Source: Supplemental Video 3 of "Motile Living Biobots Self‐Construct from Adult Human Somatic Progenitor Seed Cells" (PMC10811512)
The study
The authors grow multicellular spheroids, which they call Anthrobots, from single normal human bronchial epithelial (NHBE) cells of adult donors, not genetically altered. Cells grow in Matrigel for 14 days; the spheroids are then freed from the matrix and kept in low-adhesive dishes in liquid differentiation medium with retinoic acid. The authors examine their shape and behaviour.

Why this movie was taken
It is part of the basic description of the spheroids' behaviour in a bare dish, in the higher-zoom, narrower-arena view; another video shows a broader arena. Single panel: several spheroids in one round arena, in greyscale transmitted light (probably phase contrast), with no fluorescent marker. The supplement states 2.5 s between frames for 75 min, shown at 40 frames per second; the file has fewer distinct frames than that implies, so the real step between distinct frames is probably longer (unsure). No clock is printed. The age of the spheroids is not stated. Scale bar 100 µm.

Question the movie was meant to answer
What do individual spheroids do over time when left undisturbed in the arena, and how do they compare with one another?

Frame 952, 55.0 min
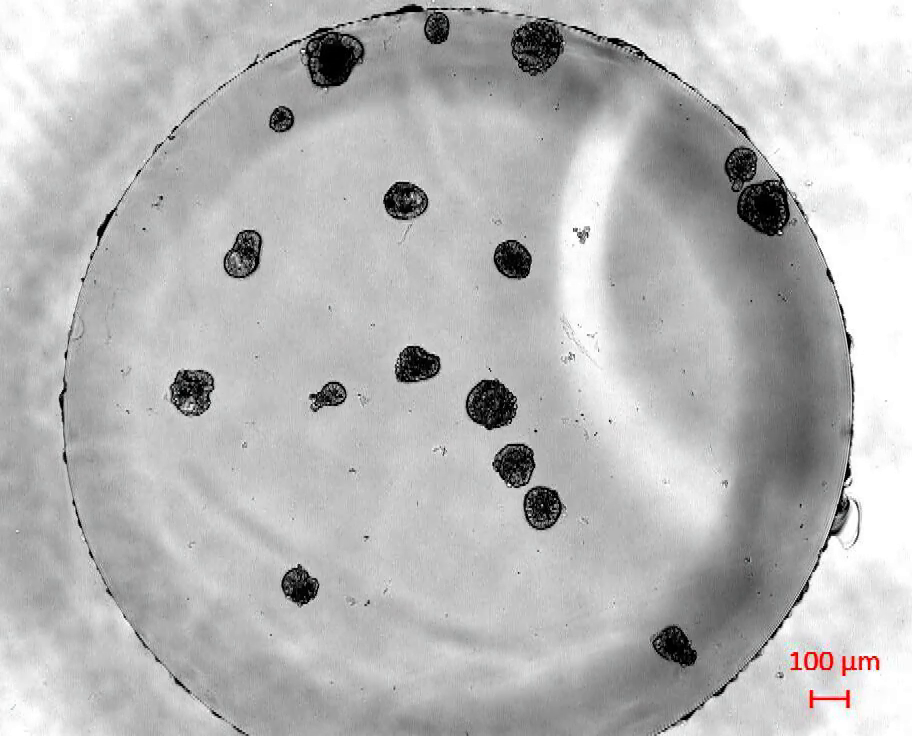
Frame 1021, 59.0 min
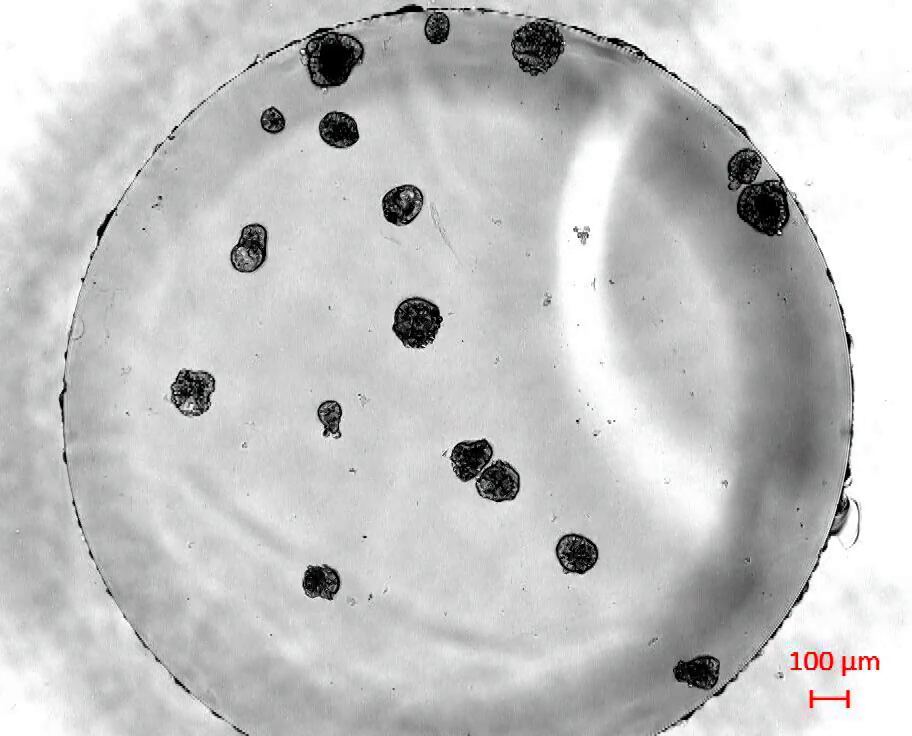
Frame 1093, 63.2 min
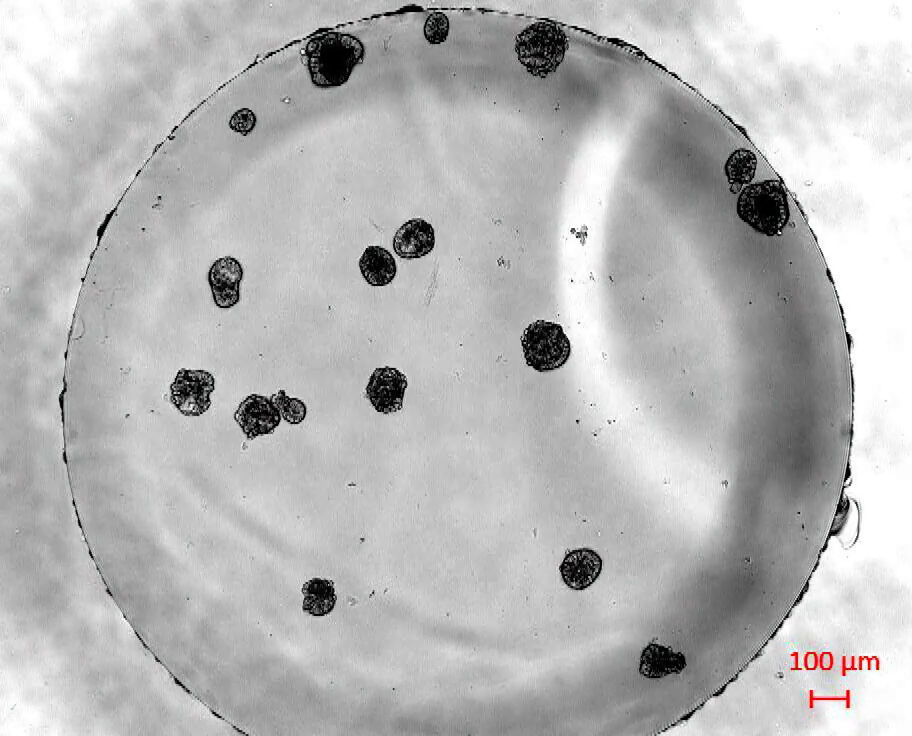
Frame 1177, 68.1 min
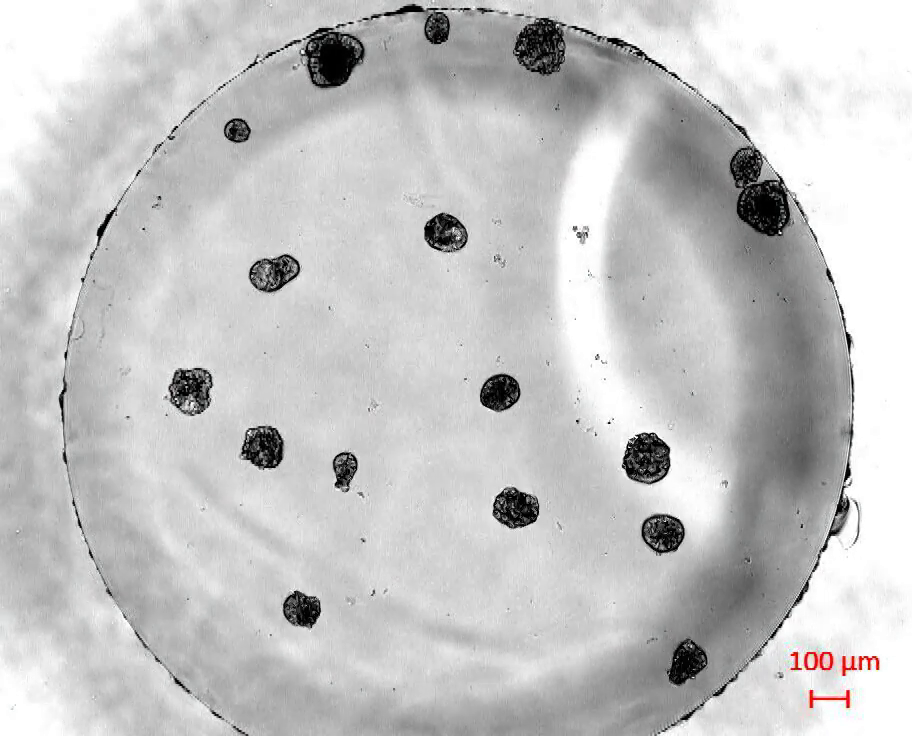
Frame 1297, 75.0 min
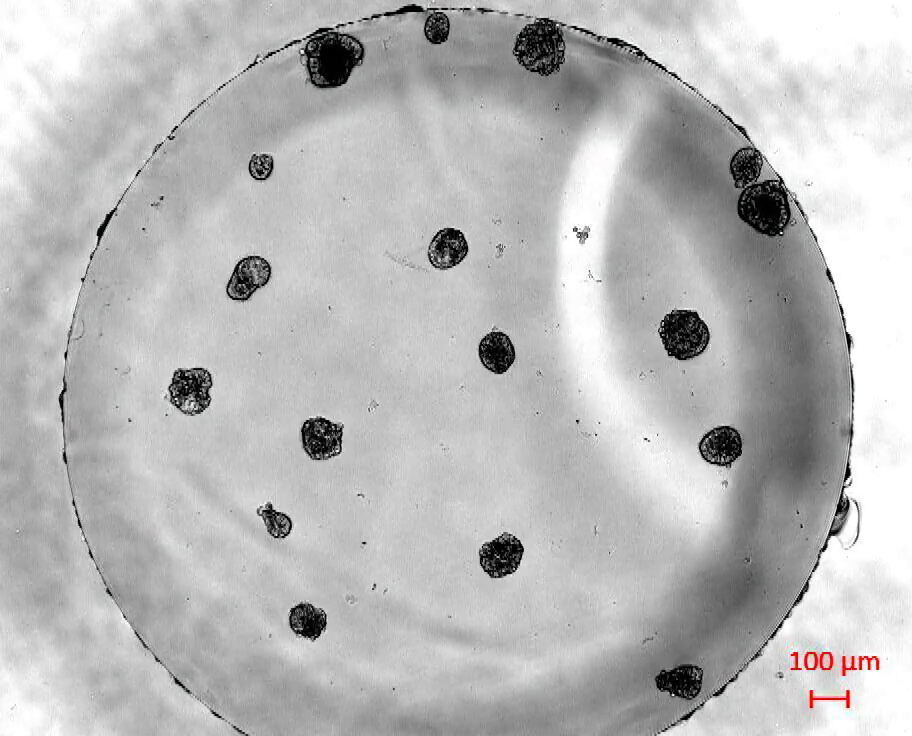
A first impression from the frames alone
A slow spheroid becomes a fast tight looper right after a multi-body contact and stays that way. Seen: before the pair broke up (about 62.4 min) both partners moved at about 1-2 µm/s. Afterwards one moved 60-90 µm per 10 s, then settled into 80-90 µm loops about every 0.4 min (roughly 12 µm/s by the labels) to the end. The change outlasts contact with the circler, so passive carrying cannot explain all of it. Established elsewhere: mechanical stimulation and released ATP can raise airway ciliary beat frequency through calcium. Inference: contact may have switched on faster beating, rolled the body so other cilia drive it, or freed it from floor drag. If it is a switch, motile style is a state of the body and not only a fixed trait of its build.

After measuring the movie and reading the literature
A rolled-over spheroid switches from slow to fast
A clump of human airway cells that had crept along on one side for an hour rolled onto another side while touching a neighbour, and from then on circled about seven times faster; whether the roll caused this is not tested.

What cannot be settled here comes first: nobody measured beat frequency, calcium or side-view posture, so why the spheroid sped up is untested. And a roll is not the general rule for speed changes in this dish: a scan of 10 tracked bodies finds 8 lasting speed doublings, and a clear roll goes with 2 of them.

The first reader's event itself is real. The fast body is A, the triangular partner of the touching pair, and not a look-alike. For about an hour it moved at a median 1.3 um/s; after frame 1081 it moved at about 9 um/s to the end. Late on its nearest neighbour is typically over 400 um away, so it is not being carried.

The stills did not reveal that A rolled over. Its outline and surface pattern had been steady on one face. Between frames 1075 and 1081 the triangle became a rounder body with a paler core and 11% more area, and this face then stayed. The change is under way at 1078, when the body has barely moved. A had been circling slowly before, with loops of about the same 50 um radius; pace changed, and probably the sense of turning.

Three bodies changed face clearly. A sped up at once. So did G, near frame 230, more modestly, from 1.7 to about 3.8 um/s, for the remaining hour. G touched nothing, but the four-lobed body I passed within about 90-140 um, later 40 um, and itself stirred at that moment, so flow from I may have tipped it. B rolled together with A yet stayed slow for 11 minutes, then leapt to about 11 um/s on the same face, alone. Release from the floor or a strand may explain B, and a restart of D, but the thread seen near B is only a hint.

Contact alone is not enough: A had been touched about twenty times earlier without lasting change.

The source paper stresses stable movement types, blames collisions for some conversions, leaves inactive periods out, and says the bots did not tend to roll. Figures 1-4 show no such event. Video 4 is too coarse to show faces and Video 2 was only viewed.

My reading: for A, the roll is the best-supported cause, about 65%, with contact as a likely trigger. Beyond A and G I claim nothing. Rolling single spheroids by pipette while filming beat frequency would settle it.

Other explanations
1. Contact switches on faster beating (ATP/calcium), about 10%. For: contact preceded the switch; the response is known in airway cells (PMC5532211, abstract). Against: about 20 earlier contact episodes of A, including the circler at 793-823 and 967-991, gave no lasting change; does not predict the face change. Untested.
2. Release from floor drag or a tether, about 20% for A as main cause, and the leading candidate for B at 1276 and D at 814 (0.02->1.8 um/s). For: B left abruptly on an unchanged face; a speck with a faint thread is seen in its path (ambiguous). Against for A: it drifted and spun freely before. The roll may itself free a body, so 2 overlaps with the main reading.
3. Identity swap: <3%.
4. Carrying by the circler or its flow as lasting cause: <3%.
5. Focus, light or splice artefact: <3%; E, H, I show no face change at 1078.

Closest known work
Nearest: PMC10811512 (opened), the source: collisions named as likely cause of some transitions, rolling called uncommon. Left as new: a timed roll coinciding with a lasting speed jump in 2 bodies, with one counter-example.
PMC12376695 Anthrobot life cycle (opened, keyword passages): displacers and statics over whole trajectories during eversion; no roll-linked switch in those passages.
PMC12467051 AggreBots (opened, keyword passages): speed, rotation and curvature tied to tissue geometry and cilia; no spontaneous face switch in those passages.
PMC5532211 (abstract only): mechanical stimulation, ATP release, higher beat frequency; supports rival 1.
Search for surface flipping and circling: nothing close.

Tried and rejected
Identity swap (tracking). Carrying by the circler late (distance). Contact as sufficient cause (about 20 earlier contacts of A). Roll as sufficient cause (B). Roll as general cause (2 of 8 doublings). My earlier statement that G was away from every body is withdrawn: body I was missing from that table. First texture match with a 30 px radius was contaminated by neighbours and repeated with 17 px. First segmentation gave no output, redone. Face events of D, and of B at 241-283 and 1195-1237, not counted: wall shading or touching bodies, where segmentation can merge. F's and the circler's flagged events were also not counted; they are brief and without lasting face change, but were not inspected one by one.

